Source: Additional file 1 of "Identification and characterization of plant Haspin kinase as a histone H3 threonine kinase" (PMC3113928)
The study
The authors look for a plant version of Haspin, a kinase known from yeast and animal mitosis, in Arabidopsis thaliana. They test its kinase activity, follow where the protein is in living cells, and examine its role in plant growth.

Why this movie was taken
To compare the Arabidopsis protein, AtHaspin, with microtubules in living cultured tobacco BY-2 cells. The cells express GFP-α-tubulin (microtubules) and, after 48 h induction with 10 µM 17-β-estradiol, AtHaspin-tdTomato. There is no separate DNA marker. Three stacked panels show the same field: two grey single channels and, at the bottom, the merge (AtHaspin-tdTomato magenta, GFP-α-tubulin green). The panels are unlabelled; judging from the merge, the top is AtHaspin-tdTomato and the middle is GFP-α-tubulin. Spinning-disk confocal, 40× objective, one image every 30 s, from late G2 to early G1; the printed clock (h:min) runs from 0:00 to 1:59. Playback 15 fps. No scale bar.

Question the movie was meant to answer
Where is AtHaspin as a cell goes through division, does its distribution change, and how does it compare with that of the microtubules?

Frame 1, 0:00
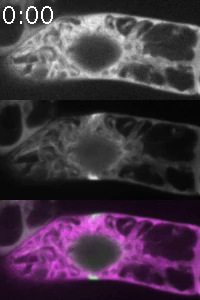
This is a vacuolated tobacco BY-2 cell preparing to divide. Its nucleus hangs in a central bridge of cytoplasm, joined by thin strands between vacuoles to the cell cortex. Plant cells lack centrosomes, so microtubules are rearranged in sequence: a cortical preprophase band marks the future division site, a spindle separates the chromosomes, and a phragmoplast builds the new wall outward to that site. In yeast and animal cells, Haspin phosphorylates histone H3 at threonine 3, which helps bring Aurora B to centromeres. To do that, the kinase must reach chromatin, so the movie asks where AtHaspin is at each stage and whether it follows microtubules or other structures.

The cell is now in late G2 or early prophase. GFP-α-tubulin is concentrated at two opposite cortical spots level with the nucleus, the preprophase band cut in cross-section, and it is narrow, as a mature band is. AtHaspin-tdTomato fills the cytoplasm and strands but is largely excluded from the nucleus, whose sharp edge suggests an intact envelope. AtHaspin is not obviously enriched at the band. The kinase is therefore probably kept from most of the chromatin for now, although induced expression may exaggerate the cytoplasmic pool. The faint tubulin signal over the nucleus could be partly out-of-focus light.

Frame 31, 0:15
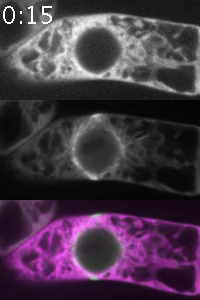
The cell is advancing through prophase, shifting microtubules from the cortex to the nuclear surface. GFP-α-tubulin builds up gradually around the nucleus, most clearly from about 0:10, until it forms a bright rim with extensions reaching the preprophase band. The band persists but looks weaker, especially at its brighter edge. In plant cells generally, nucleation on the nuclear envelope builds the prophase spindle while the band is dismantled, so tubulin is probably being redistributed here too, although clear poles are not yet visible.

Over the same minutes the nucleus changes from a tapered oval to nearly round, perhaps because the forces from the cytoskeleton around it have changed. AtHaspin-tdTomato is still excluded from it, so the envelope still acts as a barrier. The kinase fills the perinuclear cytoplasm but does not form a matching rim: the merge shows tubulin enriched there relative to AtHaspin. So far, AtHaspin is not following the microtubules as they reorganize.

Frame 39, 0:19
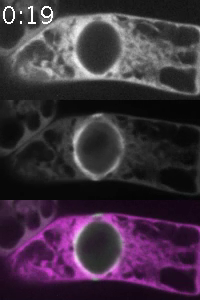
The cell is consolidating its perinuclear microtubules into a prophase array. GFP-α-tubulin, ragged and radiating at 0:15, now forms a smoother, brighter, nearly continuous shell, strongest on the flanks facing the two cell ends. Those flanks are where spindle poles would be expected, since plant prophase spindles usually form perpendicular to the band, but the signal has not focused into distinct poles. The radial extensions fade as the shell sharpens, so tubulin is probably being drawn into microtubules at the envelope.

The nucleus stretches within the plane of the preprophase band, from round to oval, and nearly closes the gap to the cortex on one side. Microtubules bridging to the band may be pulling it, or the flanking arrays may be squeezing it; the movie cannot separate these. The band persists at both cortical sites.

AtHaspin-tdTomato remains sharply excluded from the nucleus, so the envelope is probably intact. Outside it, however, the kinase becomes more concentrated in a narrow perinuclear zone, rising from about 25% to about 50% brighter than the cytoplasm further out. This is broader and weaker than the tubulin shell, and equally bright tubulin at the band gives little matching AtHaspin, so bleed-through is not the main cause. Organelles displaced by the dense microtubules could leave richer cytoplasm there; binding to the envelope or to microtubules is possible but not shown.

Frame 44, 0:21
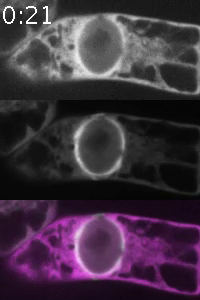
The nuclear envelope has just lost its barrier function, marking the end of prophase. AtHaspin-tdTomato stays sharply excluded until the last half-minute, then spreads through the whole nuclear space between two consecutive images. GFP-α-tubulin also rises slightly inside, so general permeabilization is more likely than selective import of the kinase. In other cells, mitotic phosphorylation takes nuclear pores apart before the membranes disperse. Something similar probably happens here, since the nucleus keeps its oval outline and microtubule shell.

AtHaspin can now reach the chromosomes, but it is still fairly diffuse and dimmer than in the cytoplasm, with no clear chromosomal pattern. Mixing may be incomplete, or chromatin may take up space. One patch stays darker for both proteins, perhaps the remaining nucleolus or packed chromosomes; without a DNA marker this is unresolved.

The preprophase band has faded to a faint trace, consistent with its dismantling around envelope breakdown. The shell has not yet become a bipolar spindle, so AtHaspin entered before microtubules visibly invaded the nucleus.

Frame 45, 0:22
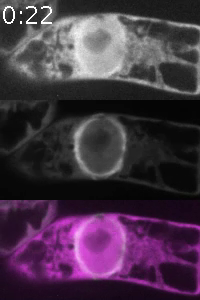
AtHaspin-tdTomato has now flooded the nuclear space, within about a minute of the barrier failing. Its signal there matches the perinuclear cytoplasm and exceeds much of the vacuole-rich cytoplasm, so its dimness at 0:21 mainly reflected incomplete entry. The old nuclear edge has nearly vanished in this channel. Higher signal than in the outlying cytoplasm need not mean binding: the nuclear space lacks organelles that take up volume, although weak retention is possible.

GFP-α-tubulin rises far less inside, perhaps because much of it is held in the microtubule shell. That makes the case for purely non-selective entry weaker than I suggested at 0:21, though leakage through a failing envelope still fits best. The shell is slightly softer but still closed, with no bipolar spindle.

One compact, irregular region still excludes much AtHaspin and is also low in tubulin. It is probably the dissolving nucleolus or crowded chromosomes; either way, clear chromosomal enrichment of the kinase is not yet visible.

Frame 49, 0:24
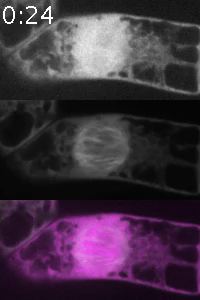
The cell has entered prometaphase: its microtubules have broken into the former nucleus and are building a spindle. The GFP-α-tubulin shell stays closed until about 0:22, softens at 0:23, and within another minute is replaced by fibres crossing the interior. They run mostly along the cell's long axis, perpendicular to the earlier preprophase band, and the array widens along that axis. Its ends are still broad, without focused poles. Invasion thus follows AtHaspin's entry by roughly two minutes, so the envelope probably leaked before its remnants, or the shell itself, gave way.

AtHaspin-tdTomato does not stop at parity: it keeps rising in the former nuclear space until about 0:23. By 0:24 it is roughly twice as bright there as in the organelle-rich cytoplasm toward the cell ends, and somewhat brighter than the clear cytoplasm between spindle and cortex. It still does not reproduce the fibres, so it shows no clear microtubule binding. The lack of organelles in the spindle region could explain much of this excess, but partial retention there, for example on chromosomes, would also fit.

The region excluding AtHaspin shrinks and blurs until it is almost gone. This favours a dissolving nucleolus over packed chromosomes, although chromosomes spreading apart could look similar. Tubulin-poor gaps between fibres may hold chromosomes.

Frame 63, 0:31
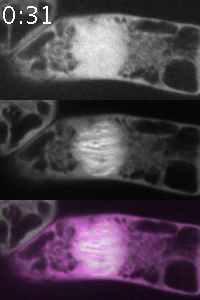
The cell is maturing its prometaphase spindle, probably bundling microtubules into kinetochore fibres that pull chromosomes toward the equator. The GFP-α-tubulin fibres, sparse and wavy at 0:24, become denser, thicker and more parallel to the cell's long axis, while the closed outline of the old shell disappears. Some of the late brightening is probably imaging, because the neighbouring cell brightens too, but the fibres had already sharpened by 0:28. The spindle also shortens slightly along its axis and stays barrel-shaped, with broad ends, as is common in acentrosomal plant spindles. Dark slits between the bundles probably contain chromosomes, but they do not form a single equatorial band, so alignment at metaphase cannot be confirmed.

AtHaspin-tdTomato becomes nearly uniform through the spindle region as the last faint excluded patch disappears, further favouring a dissolved nucleolus. Even as the fibres strengthen, the kinase neither follows them nor marks a visible plate; a small chromosome-bound fraction could still be masked by the diffuse pool.

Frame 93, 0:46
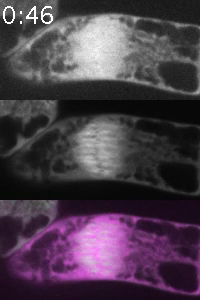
The cell has probably reached metaphase and is holding its chromosomes at the equator, without visible anaphase separation. GFP-α-tubulin fibres, wavy and partly crossing at 0:31, become thicker and more parallel. From about 0:34 to 0:38 they are already interrupted near the middle, and a shallow tubulin-poor zone keeps reappearing at the same place until 0:46, when it divides the array into two halves. Kinetochore fibres ending on opposite sides of aligned chromosomes would produce this pattern, although alignment is only inferred. The spindle keeps nearly the same length and its broad ends, as expected if microtubule growth and loss are balanced while the last attachments are made. Its dimmer, softer fibres at 0:46 could reflect a focus shift, so they need not mean microtubule loss.

AtHaspin-tdTomato still fills the spindle region without forming fibres or a plate visible in single images. Averaged over several images, though, its own channel is about 1% brighter at the tubulin-poor equator than just beside it from about 0:34 onward. The merge's bias toward AtHaspin there is thus mostly falling tubulin, but a small part is AtHaspin itself, as weak association with aligned chromosomes would give.

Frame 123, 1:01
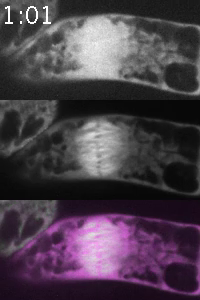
The cell is holding at metaphase. The GFP-α-tubulin array keeps nearly the same length, and its narrow equatorial gap persists without widening as it would if sister chromatids were separating. The gap shows as a row of small dark interruptions and is deepest between about 0:54 and 1:01, strengthening the case for aligned chromosomes between opposing kinetochore fibres. By 1:01 the outer fibres bow inward toward the ends, so the spindle looks more rounded, though still without sharp poles. The spindle checkpoint is probably still restraining anaphase about 40 minutes after AtHaspin entered the nucleus. Without a control cell, the movie cannot show whether induced AtHaspin or illumination prolongs this.

Most AtHaspin-tdTomato stays diffuse and extends beyond the fibres toward the cortex, so it probably fills vacuole-poor cytoplasm rather than binding the spindle. No plate stands out in single images, but averaged over several, its signal keeps a slight local maximum, roughly 1 to 2%, exactly where tubulin dips. A small chromosome-associated fraction is therefore plausible beneath the diffuse pool. Outside the spindle, small vacuoles and strands keep rearranging, so the cytoplasm remains active while the spindle stays in place.

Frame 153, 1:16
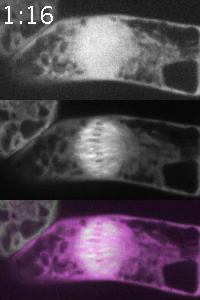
The cell remains at metaphase, about 55 minutes after AtHaspin entered the nucleus, with no sign that sister chromatids have separated. The GFP-α-tubulin array keeps its length and rounded barrel shape, and its equatorial interruptions shift and vary in clarity without opening into a widening gap. Individual fibres change from image to image, so the spindle is probably in a dynamic steady state, with tubulin turning over while opposing forces balance. Whether this wait is unusually long cannot be judged without a control cell, nor can the movie show whether a persistent checkpoint signal, excess AtHaspin or illumination is responsible.

AtHaspin-tdTomato shows no dark spots matching the equatorial tubulin-poor slits. Through most of the hold it is instead very slightly brighter in them, whereas away from the equator it is indifferent to fibres and gaps. If those slits contain chromosomes, this fits a small bound fraction, and simple displacement by microtubules fits less well, since it should act along the whole spindle. The excess is only about 1% and weakens in the last few minutes, so binding remains unproven without a DNA marker. Cytoplasmic strands and small vacuoles at the cell ends continue to remodel, so the cell remains active.

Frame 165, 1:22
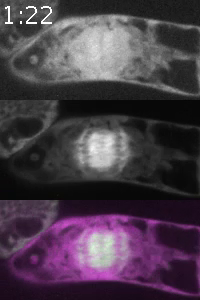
The cell has broken its long metaphase hold, passed through anaphase and begun building a phragmoplast. From about 1:17, the short dark slits lengthen along the spindle axis. By 1:18 to 1:20, GFP-α-tubulin is concentrated toward both poles, while longer fibres span a dimmer middle. This fits kinetochore fibres shortening as they carry sister chromatids apart, after the checkpoint is satisfied; meanwhile the spindle lengthens by roughly a sixth and becomes about a third narrower. By 1:21 the midzone refills with microtubules, and at 1:22 it is a dense block flanked by two tubulin-poor bands, probably the separated chromosome sets, with remnant polar microtubules beyond them. A focus shift near 1:22 may sharpen this change.

AtHaspin-tdTomato does not follow tubulin toward the poles. In the probable chromosome bands it is no brighter than in the polar cytoplasm beside them, so nothing suggests that it rides on the separating chromosomes; their strong relative signal in the merge reflects low tubulin. It is somewhat brighter in the midzone. From about 1:21 a faint dark line crosses that midzone in the AtHaspin channel, about 5% below its surroundings by 1:22, with tubulin also slightly lower there. This deficit probably marks the first vesicles or other material gathering where the cell plate will form.

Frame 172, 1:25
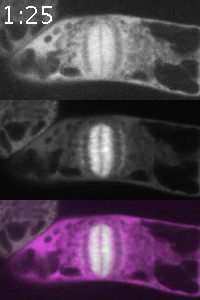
The cell has turned its midzone into a two-sided phragmoplast and is probably starting the new wall. The GFP-α-tubulin block is split by an increasingly sharp midline by 1:24, then thins slightly along the division axis while spreading by about a third toward both side walls by 1:25. In plant cells, microtubules carry wall-building vesicles to this midline; the midline becomes more depleted of AtHaspin-tdTomato, as vesicles or a young cell plate filling the space would produce.

From late in minute 1:24, and most sharply at 1:25, AtHaspin also fades from two bands flanking the phragmoplast, matching the tubulin-poor zones that probably hold daughter chromosomes. By the end of this interval they are about a quarter dimmer than the cytoplasm on their polar side. Compacting chromatin or a re-forming envelope could exclude it. The kinase is now brighter among phragmoplast microtubules than in these bands, but organelle-poor cytoplasm could explain this without microtubule binding. Bleed-through is unlikely to be the main cause, since equally bright tubulin at 1:22 gave little such contrast.

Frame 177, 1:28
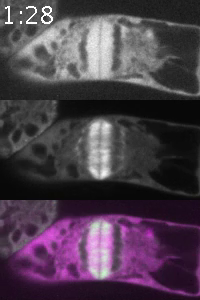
The cell is re-establishing the separation between AtHaspin and its chromatin while the phragmoplast grows toward the side walls. AtHaspin-tdTomato drops steadily in the two flanking bands, which become sharp-edged and nearly as dark as vacuoles by 1:28. Chromatin compaction may have expelled it first, with membrane then re-forming around the daughter nuclei. A resealed envelope alone would trap protein, so continued loss would need further compaction or nuclear export. Beaded GFP-α-tubulin persists along the bands' polar faces, probably at the new nuclear surfaces.

The phragmoplast lengthens by roughly a sixth and nearly reaches the cortex in this plane. Its tubulin dims in the centre from about 1:27 but stays bright at both ends, suggesting that microtubules are being lost behind the advancing edges, where the plate is older. AtHaspin stays bright throughout, so the centre looks relatively AtHaspin-rich in the merge. This weakens both microtubule binding and bleed-through as explanations. Its midline deficit becomes thinner and sharper, consistent with a consolidating cell plate.

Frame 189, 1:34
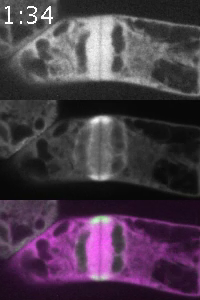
The phragmoplast has reached the side walls, while its older centre comes apart. GFP-α-tubulin fades in the middle, its striations smoothing away by about 1:33, and remains in two flattened caps at the cortex. These are probably cuts through a ring whose microtubules persist where the plate is still growing. The caps lie about where the preprophase band was, consistent with guidance to that site. The dark midline now spans nearly the whole cell, but fusion with the parental wall cannot be judged.

AtHaspin-tdTomato stays bright between the daughter nuclei and out to the cortex, despite this tubulin loss. Dense microtubules are therefore not needed to hold it there; organelle-poor cytoplasm or association with plate-related membranes could explain its persistence. It remains depleted from the midline itself.

The nuclei still exclude AtHaspin and gain smoother, more continuous tubulin rims, fitting re-formed envelopes. One appears as two lobes separated by a thin cytoplasmic seam, perhaps a fold or incomplete coalescence of chromatin masses.

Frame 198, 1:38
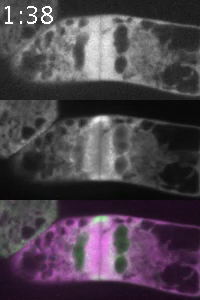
The cell is finishing cytokinesis unevenly around its edge. One cortical GFP-α-tubulin cap fades strongly from about 1:36 and is nearly gone by 1:38, while the opposite cap persists but softens. Phragmoplast microtubules are probably lost where the plate has joined the parental wall, so one side may have finished first; a tilt or focus change could exaggerate this. The midline deficit still spans the cell.

The daughter nuclei become rounder and move slightly away from the plate, as expected while they re-form and expand. They still exclude AtHaspin-tdTomato, while their GFP signal rises relative to it. The neighbouring cell brightens too, so this may be mostly display scaling rather than tubulin entry. Patchy tubulin between nuclei and plate may be new nuclear-surface microtubules or phragmoplast remnants.

AtHaspin remains concentrated beside the plate, though contrast with the surrounding cytoplasm weakens and a small dark intrusion appears by 1:38. Organelles or vacuoles are probably re-entering this zone, favouring organelle-poor cytoplasm over stable binding. Vacuoles are remodelling into smaller profiles beyond one nucleus.

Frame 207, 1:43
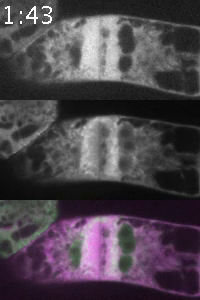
The cell has cleared its last phragmoplast microtubules in this plane and is shifting toward early-G1 organization. The remaining cortical GFP-α-tubulin cap weakens from about 1:40 and is nearly gone by 1:43, several minutes after its opposite. This fits cytokinesis finishing unevenly around the edge, although plate fusion itself is not visible. Tubulin instead brightens along the plate-facing sides of the daughter nuclei, most clearly beside the two-lobed one. In BY-2 cells generally, nuclear surfaces nucleate new microtubules after division, so this is probably the start of such an array, perhaps pushing or holding the nuclei as they move further from the plate.

Small bodies lacking both proteins enter beside the plate from 1:40, on one side only, and line up along it by 1:43. They are probably vacuoles or plastids re-entering as the phragmoplast clears. AtHaspin-tdTomato stays bright around them, supporting a cytoplasmic pool that organelles displace, and remains excluded from both nuclei and from the plate.

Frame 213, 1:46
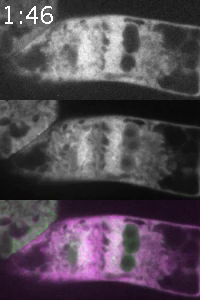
The two daughter cells are separating their interiors further: organelles refill the space beside the new plate while microtubules are kept near the nuclei. The small bodies that at 1:43 lined only one side of the plate now also appear on the other, where AtHaspin-tdTomato stays smooth until about 1:45 and is mottled by 1:46. This delayed re-entry further supports a cytoplasmic pool displaced by organelles, and the plate's thin midline becomes hard to distinguish among them.

GFP-α-tubulin thins next to the plate but remains strong along the plate-facing sides of both nuclei, which shift slightly further away. This is probably the growing perinuclear array, although general cytoplasmic tubulin contributes.

The two-lobed nucleus still sharply excludes AtHaspin. The other nucleus looks greyer, more likely because it is leaving focus than because the kinase is entering. Beyond it, several vacuole profiles give way to one large one by about 1:45, suggesting fusion or connections coming into the plane.

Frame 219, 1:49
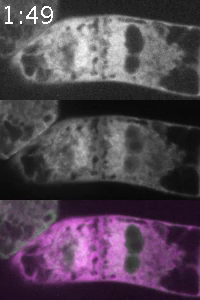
The two daughter cells now both line the new plate with organelles, as their cytoplasm returns to an interphase-like arrangement. Small bodies lacking both proteins, scattered on the later-filling side at 1:46, form a second row by 1:48 to 1:49, mirroring the first. Between the rows, AtHaspin-tdTomato fills a narrow strip from about 1:48 that is brighter than the rows but no brighter than the cytoplasm nearer the nuclei. The strip is therefore at least partly cytoplasm left between the two rows, and no dark midline is resolved within it by 1:49. Fusion of the plate with the side walls remains unresolved.

GFP-α-tubulin weakens beside both nuclei and looks more even, but the neighbouring cell dims too, so microtubule loss is uncertain. The fading GFP signal within the nuclei probably has the same cause. AtHaspin stays bright in the cytoplasm and sharply excluded from the two-lobed nucleus, with no sign of G1 import.

At the far end of the other daughter, the large vacuole profile breaks into several by 1:47 to 1:48, then becomes a lobed one. This weakens my suggestion of lasting fusion at 1:45 and fits connected, moving vacuoles passing through the focal plane.

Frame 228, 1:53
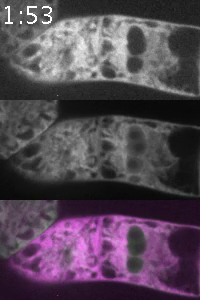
The daughter cells are rebuilding vacuoles beside the new plate. The small bodies lining it give way within about four minutes to fewer, larger rounded spaces lacking both proteins, mainly on the side of the two-lobed nucleus, with cytoplasmic strands between them. This favours vacuoles over plastids there, growing by fusion or swelling, although some may be moving into focus. The vacuole at the tapered end again breaks into separate profiles.

The AtHaspin-tdTomato strip between the two rows, already present by 1:49, becomes straighter and better defined as the spaces beside it enlarge. It has less GFP-α-tubulin per AtHaspin than the cytoplasm around the nuclei, but almost the same proportion as the thin layer along the outer cortex. It therefore resembles the cell's ordinary peripheral layer rather than something unique to the division site. Weak association with the plasma membrane in both places is possible, but so is simply less tubulin away from the nuclei; without a membrane marker this remains open.

The two-lobed nucleus still excludes AtHaspin. No ordered cortical microtubules are resolved yet.

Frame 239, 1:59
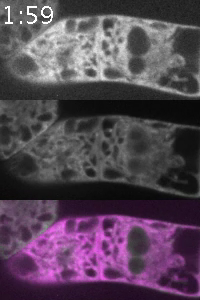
The daughter cells are rebuilding an interphase-like vacuole system as they move toward early G1. Rounded spaces lacking both proteins multiply beside the plate and extend into the tapered daughter. At its tip, separate profiles become one large, round vacuole by 1:58 that remains at 1:59, so fusion is plausible, although the earlier reversals make focal movement hard to exclude.

The AtHaspin-tdTomato strip persists while vacuoles rearrange on both sides, and still contains relatively little GFP-α-tubulin. Its proportion of the two proteins still matches the outer cortex, and the cytoplasm on either side is approaching it, so the strip stands out less by composition than before. A thin sheet of peripheral cytoplasm confined between vacuoles is enough to explain it; membrane association is not excluded. No ordered cortical microtubules have appeared.

The two-lobed nucleus still excludes AtHaspin and looks slightly wider. Round tubulin-poor patches within it are probably re-formed nucleoli. AtHaspin thus ends as it began, mostly cytoplasmic: it entered the nuclear space after envelope breakdown and was excluded again after anaphase, without clearly following microtubules. Chromosome binding in between remains unproven.

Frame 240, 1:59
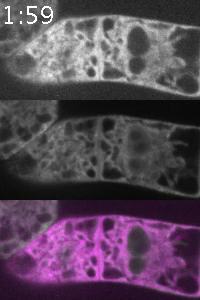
The daughter cells keep remodelling their vacuoles during this final half-minute, while AtHaspin's distribution stays the same. Around the plate and at the far end of the daughter with the two-lobed nucleus, vacuole profiles change shape and cytoplasmic strands shift, probably driven by actin-based streaming. The vacuole at the tapered tip already looks smaller and greyer, so its earlier rounding is weak evidence for fusion; movement through the focal plane fits better.

AtHaspin-tdTomato keeps its straight strip at the plate as nearby vacuoles move. The strip therefore follows the division site, although compressed cytoplasm remains an alternative to membrane association. The two-lobed nucleus still excludes the kinase. In the other daughter, a small AtHaspin-poor, relatively tubulin-rich patch is probably the edge of its out-of-focus nucleus. Ordered cortical microtubules are still not resolved, so the movie ends before a clear G1 array is visible.

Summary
This tobacco BY-2 cell divides without centrosomes by moving its microtubules through successive arrays, while AtHaspin's access to the nuclear space changes with the nuclear barrier. At 0:00, GFP-α-tubulin marks the preprophase band and AtHaspin-tdTomato is cytoplasmic. Tubulin then forms a shell around the nucleus (0:15 to 0:20), where AtHaspin also becomes moderately concentrated. The barrier fails at about 0:21, AtHaspin floods in within a minute and keeps rising until about 0:23, and microtubules invade by 0:24. The spindle matures and probably holds chromosomes at its equator from about 0:34 to 0:38. Anaphase begins near 1:17, about 55 minutes after barrier loss.

A phragmoplast forms by 1:22, splits around a sharp midline by 1:25, and reaches the side walls by about 1:34 as its older centre loses microtubules. The last cortical remnant is nearly gone by 1:43. AtHaspin leaves the probable chromosome zones from about 1:24 to 1:25 and is excluded from the re-formed nuclei. Organelles and vacuoles then refill the cytoplasm beside the plate, but no ordered cortical array is resolved by 1:59.

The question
The movie answers this partly. AtHaspin's distribution clearly changes: it is cytoplasmic and excluded from the nucleus (0:00), denser around the nucleus in late prophase (0:19), concentrated through the spindle region (0:22 to 1:22), then between the daughter nuclei and again excluded from them (1:28 to 1:43), ending cytoplasmic with a strip at the division site (1:59). AtHaspin-GFP in Arabidopsis root cells, filmed by the same authors, shows the same exclusion, entry and renewed exclusion.

It does not clearly follow microtubules. It lacks the preprophase band and spindle fibres (0:00, 0:24), is only weakly raised beside the perinuclear shell (0:19), and stays between the nuclei as phragmoplast tubulin disappears (1:34). During metaphase it is about 1% brighter at the tubulin-poor equator, seen only by averaging images. That hints at a small chromosome-bound fraction under the diffuse pool, but without a DNA marker it is not proof, and no centromere pattern is resolved. The final strip suggests, but does not prove, plate association.

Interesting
1. AtHaspin has a faint equatorial excess from about 0:34 until roughly 1:12, and in the separating chromosome bands at 1:22 it is no brighter than the cytoplasm on their polar side. Off the equator it ignores fibres and gaps, so displacement by microtubules is a poor explanation. I am fairly confident in the excess, less in chromosome binding. Test with a histone or centromere marker, free tdTomato as a volume control, and higher magnification.

2. AtHaspin leaves the probable chromosome zones from about 1:24 to 1:25, around when nuclei should be re-forming. I am confident in the loss but not its cause: compaction could expel it, or export could remove it. Test with histone and envelope markers, inert proteins of similar size, and an export inhibitor.

3. Metaphase lasts long, and one daughter nucleus appears two-lobed. In the authors' Arabidopsis root movie, one cell goes from barrier loss to visible daughter nuclei in about 20 minutes, against about an hour here, though species and tissue differ. Excess AtHaspin could disturb chromosome alignment: mouse stem cells overexpressing Haspin are prone to misalignment yet still divide (PMC8494884), and a Haspin inhibitor reportedly causes misalignment in BY-2 cells (PMC9971157). Confidence is low with one cell, no control, and lobes seen in one plane. Compare uninduced and kinase-dead lines, with a histone marker, z-stacks and equal illumination.

4. The strip at the division site appears from about 1:48, once organelles line both sides, and has nearly the same AtHaspin-to-tubulin proportion as the outer cortex. Confined peripheral cytoplasm is enough to explain it; membrane binding is a low-confidence alternative. Test with a plasma-membrane dye and FRAP.

